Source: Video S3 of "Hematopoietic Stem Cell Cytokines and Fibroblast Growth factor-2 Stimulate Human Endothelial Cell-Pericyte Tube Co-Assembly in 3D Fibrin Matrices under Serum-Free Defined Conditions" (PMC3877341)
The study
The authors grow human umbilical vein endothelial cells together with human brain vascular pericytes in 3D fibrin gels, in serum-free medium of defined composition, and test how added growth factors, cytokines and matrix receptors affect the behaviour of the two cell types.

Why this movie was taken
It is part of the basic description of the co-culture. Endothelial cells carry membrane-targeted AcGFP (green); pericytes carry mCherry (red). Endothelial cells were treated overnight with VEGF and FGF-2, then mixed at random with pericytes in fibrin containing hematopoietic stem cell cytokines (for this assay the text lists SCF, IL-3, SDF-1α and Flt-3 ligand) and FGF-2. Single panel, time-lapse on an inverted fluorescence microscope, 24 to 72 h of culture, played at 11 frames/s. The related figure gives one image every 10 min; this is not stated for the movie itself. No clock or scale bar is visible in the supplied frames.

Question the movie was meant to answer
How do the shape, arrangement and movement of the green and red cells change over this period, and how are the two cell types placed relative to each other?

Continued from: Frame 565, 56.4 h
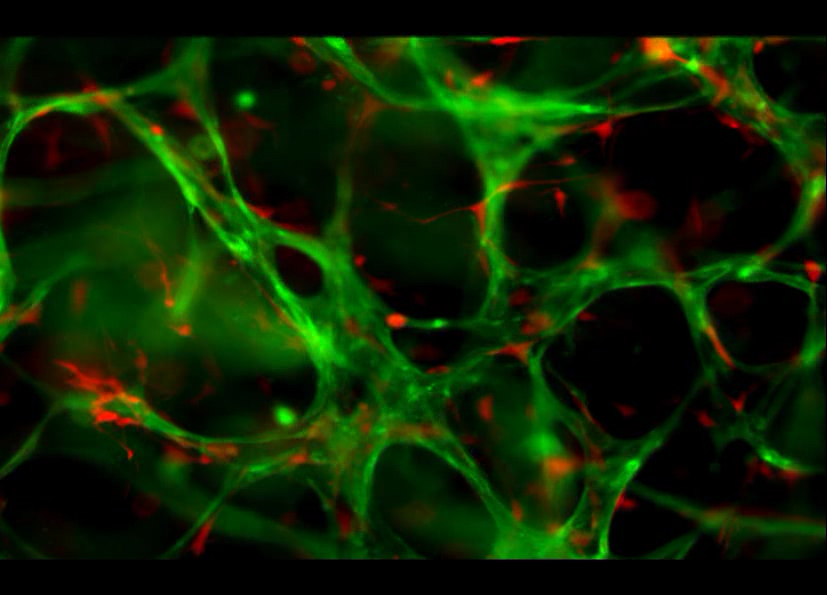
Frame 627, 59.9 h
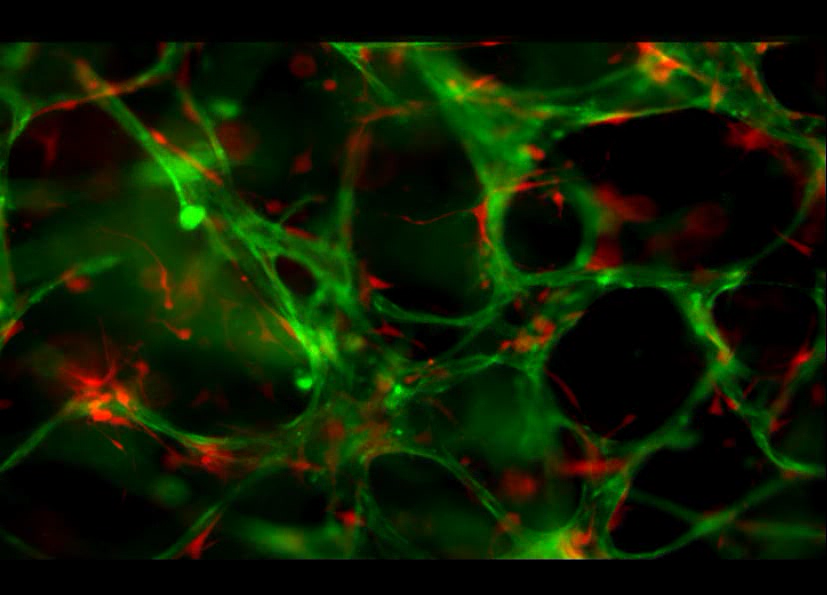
The endothelial cells rebuild a weak link and close the space beside the second vertical cord. From about 58.2 h the fine strand between trunk and cord foot gives way to a thicker, smoothly arched cord. The compact pericyte is no longer recognisable at its end, so it was probably not an essential anchor. On the cord's other side, an endothelial arc sharpens into a near-complete ring around a rounded gap, with pericytes along its outside; changing focus may contribute, and the gap is more likely a matrix space than a lumen.

Below the upper sheet, a star-shaped pericyte draws in its downward process and by 59.4 h lies flat along the cord, consistent with adhesion and spreading. The right descending branch extends to the cords below while its flanking pericyte shortens onto it.

Left of the trunk, a compact, AcGFP-bright body forms at the side spindle's attachment at 58.2 h. The spindle shortens into a second lobe against it by 58.8–59.2 h, and the two fuse into one rounded body by 59.6 h. That sequence is the reverse of a division, so retraction into a rounded cell is the likelier reading, though death remains possible.

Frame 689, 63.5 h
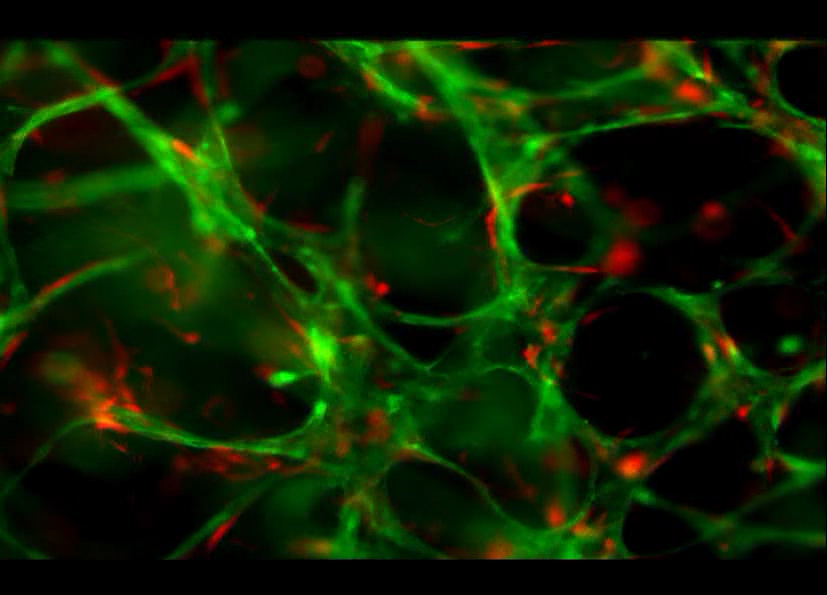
The endothelial cells part the link between the second vertical cord's foot and the right sprout. It thins by 61.1 h, then separates at around 61.7 h; the near remnant retracts by 62.9 h while the sprout's arch swings away. An mCherry-labelled pericyte stays stretched along the vacated path, again consistent with pericytes gripping matrix independently of endothelial tension. The upper sheet meanwhile condenses into narrower strands, probably by actomyosin contraction. The ring's far side also dims, but focus is changing there, so loss is uncertain.

The rounded, AcGFP-bright endothelial cells do not share one fate. The upper one flattens into the trunk by 61.1 h after about three hours, without splitting, which fits a reversible loss of adhesion. The lower one stays compact until about 62.5 h, then elongates outward by 62.8 h. On the right descending branch, a bright cell seen from 60.5 h elongates off the branch into the open gap by 62.9–63.2 h and appears as a free, compact body by 63.5 h. It is out of focus, so it may have crossed behind the branch, but here rounding seems to precede leaving rather than re-spreading.

The rebuilt arch between trunk and cord foot persists, while the pericyte process reaching into fibrin beside the second vertical cord fades to a fragment, supporting withdrawal.

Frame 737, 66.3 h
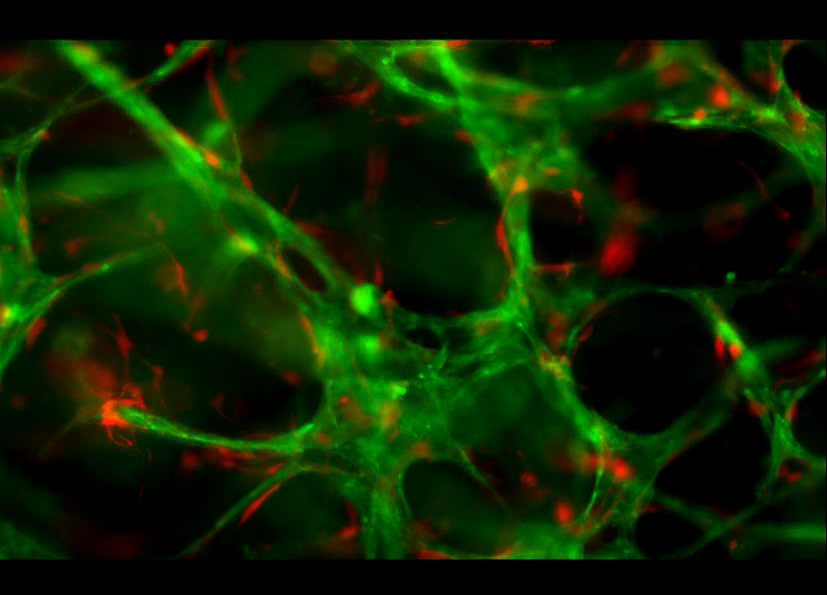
The endothelial cells fill the space beneath the arch between the trunk and the foot of the second vertical cord while shedding older links. Membrane spreads under the arch, clearest from 64.9 h, and by 66.3 h fanned strands leave only a small opening, probably through renewed lamellar spreading over matrix. From the same foot, fine strands also reach the pericyte-bearing node below it from about 64.5 h, a new route that bypasses the broken link to the right sprout.

Above the trunk, the last stump of the first central vertical cord ends in a bright knob by 63.7–64.0 h and merges into the trunk by about 64.4 h. An mCherry-labelled strand stays where its upper half ran, so the pericyte outlasts the cord. A rounded, AcGFP-bright cell appears near the stump's attachment by 65.8 h, which fits retraction and lost adhesion, though mitotic rounding is possible. The lower rounded cell that had elongated outward is drawn back into the trunk by about 64.9 h.

An oblique strand below has a free tip by 65.3 h and then shortens, and the long upper-right link ends bluntly by 66.3 h, both consistent with failed anchorage. The pericyte along the second vertical cord holds its place. At the lower-left cluster, curled pericyte processes surround the endothelial end as its outer extension fades, perhaps wrapping it, though depth is unresolved.

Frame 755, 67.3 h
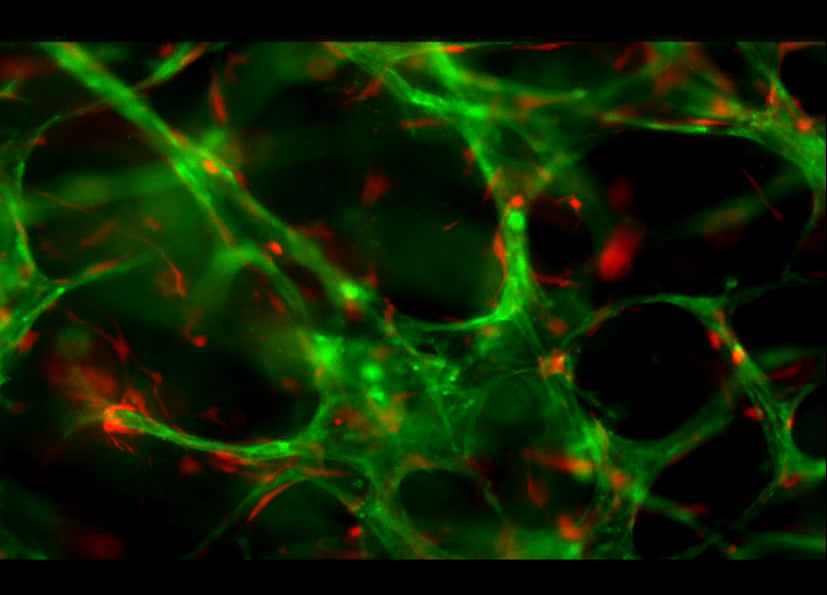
The endothelial cells lose cohesion at one end of the second vertical cord while two earlier changes reverse. Where that cord meets the upper sheet, AcGFP-rich membrane gathers beside the pericyte from 66.6 h and rounds into a compact body by 66.9 h, then shifts slightly down the cord. By 67.3 h the pericyte body caps it, and only dim endothelial signal links it to the sheet. This fits a weakening attachment, with the pericyte perhaps bridging it; mitotic rounding is also possible.

By contrast, the rounded cell above the trunk begins to flatten from about 66.7 h, without visibly splitting, and by 67.3 h it is clearly smaller and drawn out along the cord, supporting reversible rounding. The long upper-right link, blunt at 66.3 h, extends a tapered tip with mCherry along it, so its detachment was not simply followed by retraction.

Beneath the trunk-to-foot arch, the fanned strands thin and gather into ragged clumps as the arch sharpens. The filling is therefore already partly reversing, probably through contractile condensation, although focus also changes there.

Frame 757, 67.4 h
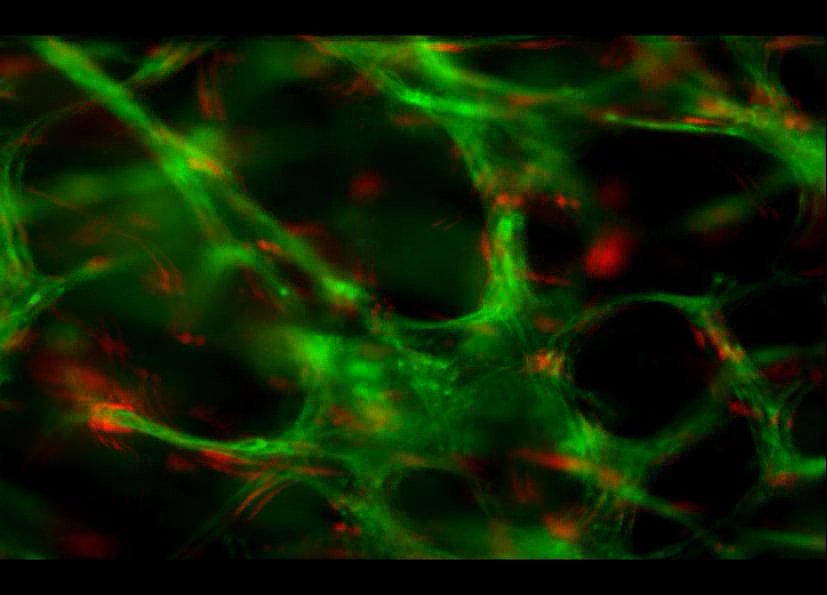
The co-culture does not visibly change over these few minutes, as expected for cells that rearrange over tens of minutes to hours. Endothelial cells and pericytes appear doubled by the same small offset across the whole field, as if two slightly shifted images were blended, so the paired pericyte bodies capping the second vertical cord are not a division, and the parallel pericyte processes are not new growth.

Allowing for that, the weakened attachment at the top of this cord has neither broken nor recovered: dim endothelial signal still links it to the upper sheet, with the pericyte in place. The AcGFP-bright body just below looks stretched and less distinct, but the blending prevents reading this as spreading or division. The trunk-to-foot arch persists above the ragged endothelial clumps, so whether the pericyte holds the failing junction together remains open.

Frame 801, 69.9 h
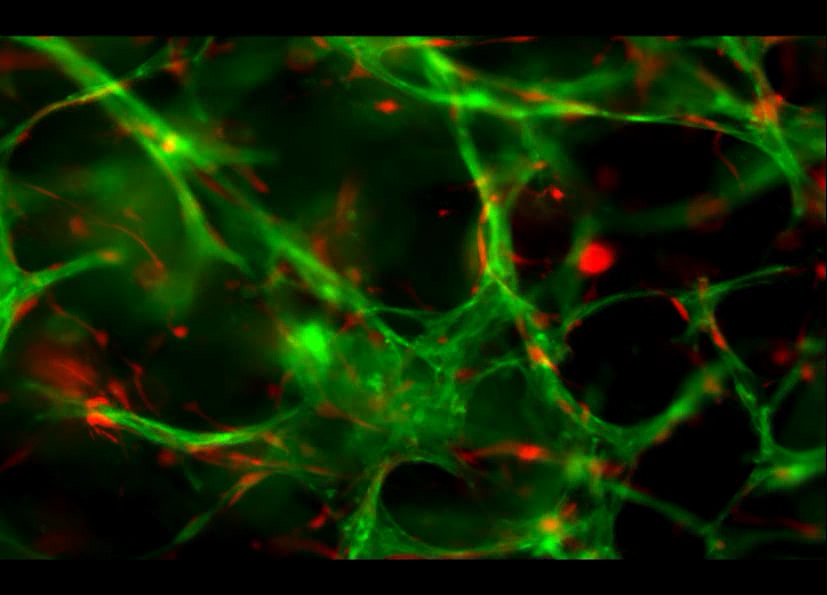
The endothelial cells now strengthen three links, two of them where pericytes already lie. At the top of the second vertical cord, the AcGFP-bright body elongates and merges into the cord by about 68.7 h without visibly splitting. The dim connection above then narrows into a continuous cord by 69.9 h, so the attachment recovered; respreading is likelier than division.

From this cord's foot, the fine strands running down to the pericyte-bearing node thicken steadily from about 68.2 h into a broad cord. This is a different route from the link to the right sprout lost at 61.7 h, whose path stays without endothelium while the pericyte there is reduced to fragments. Pericytes elongate along the new cord, and by 69.5 h an mCherry strand seems to run from the vertical cord's margin into it, though projection cannot show whether they guide it. The tapered upper-right tip also reaches the upper sheet by about 69 h, with mCherry alongside.

The trunk-to-foot arch meanwhile thins from 68.3 h and splits into finer strands, as membrane spreads downward from the foot, probably because tension shifts onto the new attachments.

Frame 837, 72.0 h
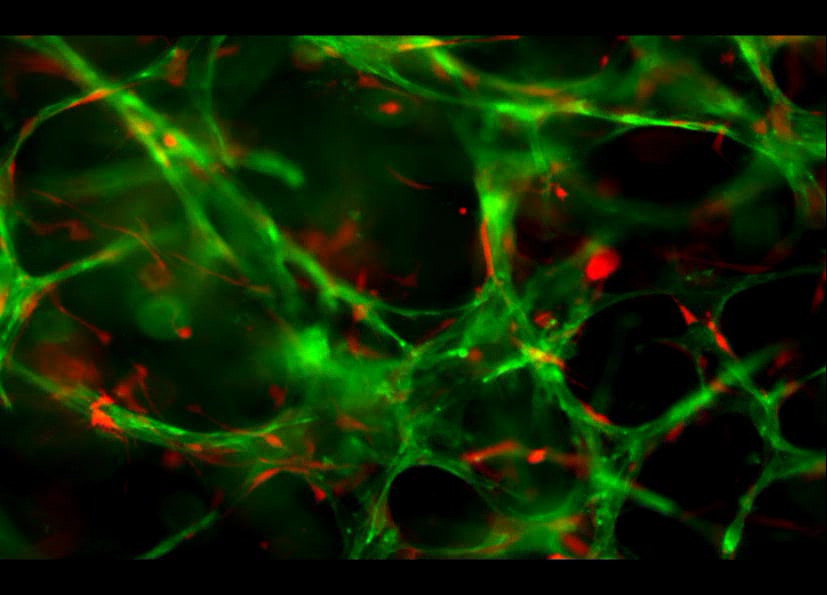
The endothelial cells end the recording by tearing the membrane sheet below the second vertical cord's foot. From 70.6 to 71.0 h the sheet pulls into a sharp, straight-sided edge; by 71.3 h that edge is reduced to a bright-ended remnant, which shortens and swings up toward the foot. The strand linking the sheet to the pericyte-bearing node has a free end by about 71.4 h and draws in to a short, AcGFP-bright stump by 72.0 h. Slow condensation, a break within minutes and then gradual shortening fit contractile tension exceeding adhesion. The pericyte stretched below stays in place, and the new cord from foot to node holds.

Other links fail too. At lower right, a fine strand parts and ends in a bright knob by about 71.3 h. The top of the second vertical cord dims and broadens after 71.3 h while AcGFP concentrates lower, so its repair may be failing again, though focus contributes; its pericyte remains alongside.

By 72 h the network is still exchanging links, and many pericytes lie along it without stabilising every connection.

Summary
Endothelial cells build and continually rework a network in fibrin, while pericytes lie along it and also hold the matrix independently. At 24 h, AcGFP-labelled endothelial cells already form branching cords, with many pericytes scattered. From 30 to 39 h the cords thicken at junctions and drop weak links. From 40 h rebuilding accompanies pruning. A second vertical cord forms between 42.7 and 48 h beside a fine pericyte process, and the first, parallel one then loses almost all AcGFP from its upper half by 54 h; its last stump retracts by 64.4 h. The sheet that spreads from the first cord's foot by 41.3 h narrows to an arch by 48.5 h. Its thick strand parts at about 50.2 h over membrane that still spans the path, thins by 54.1 h and thickens again by 59.9 h. By 51 h smooth cords enclose rounded gaps. Links still strengthen at 69.9 h and break at 71.3–71.4 h.

Slow condensation, and quick recoil at some breaks, suggest actomyosin tension competing with integrin adhesion, though neither was measured. Pericytes stretch, shorten and settle along cords, probably attracted by endothelial PDGF-BB and other factors known from related cultures (PMC9441561). Their presence does not stabilise every connection.

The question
The movie answers this partly. Endothelial cells change from broad, irregular cords (24.0 h) to thicker cords (38.9 h), then to an arched mesh (51.2 and 63.5 h) that is still exchanging links at 72.0 h. They move by sprouting, sheet spreading and retraction. Many pericytes change from compact or isolated to elongated along endothelial cords; recruitment is clearest at 25–30 and 47.4 h. About half of the sharply visible mCherry area lies on or right beside sharp endothelial membrane throughout: 48% against 35% expected by chance before 30 h, and 52% against 31% after 66 h. Placement along cords is therefore already non-random at 24–30 h and tightens moderately. Some pericytes stay in the fibrin, and the lower-left cluster barely moves. Projection and changing focus leave direct contact, outer-surface placement and open lumens unproven.

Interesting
1. Pericytes often remain where endothelial links withdraw, but only some paths are reoccupied. The upper-left link lost at 38 h is restored by 49.3 h. The first vertical cord's path keeps an mCherry strand without regaining a cord, and after the link from the second cord's foot to the right sprout is lost at 61.7 h, a new cord takes a different route. Pericytes may preserve matrix tracks, but a held track does not ensure regrowth. Confidence: moderate for the pattern, low for cause, since some pericyte holds were temporary. Test: ablate these pericytes, image collagen IV and fibronectin, and compare reconnection rates.

2. The trunk-to-cord link repeatedly spreads, condenses, partly breaks and re-spreads (41–60 h), apparently with some membrane always spanning it. A connection can thus outlast the strand that first formed it, while a neighbouring cord is lost for good. Confidence: high for the cycling, moderate for contractile tension. Test: laser-cut strands and measure recoil with or without blebbistatin.

3. Endothelial cells round up for two to three hours, then flatten back without a visible split (45.8–48.9 h; 58.2–61.1 h; 65.8–67.9 h), though one bright cell seems instead to leave its branch at 63.5 h. This may be reversible loss of adhesion. Confidence: moderate for recovery, low for mechanism, since division could be missed. Test: confocal imaging with nuclear, mitotic and caspase reporters.

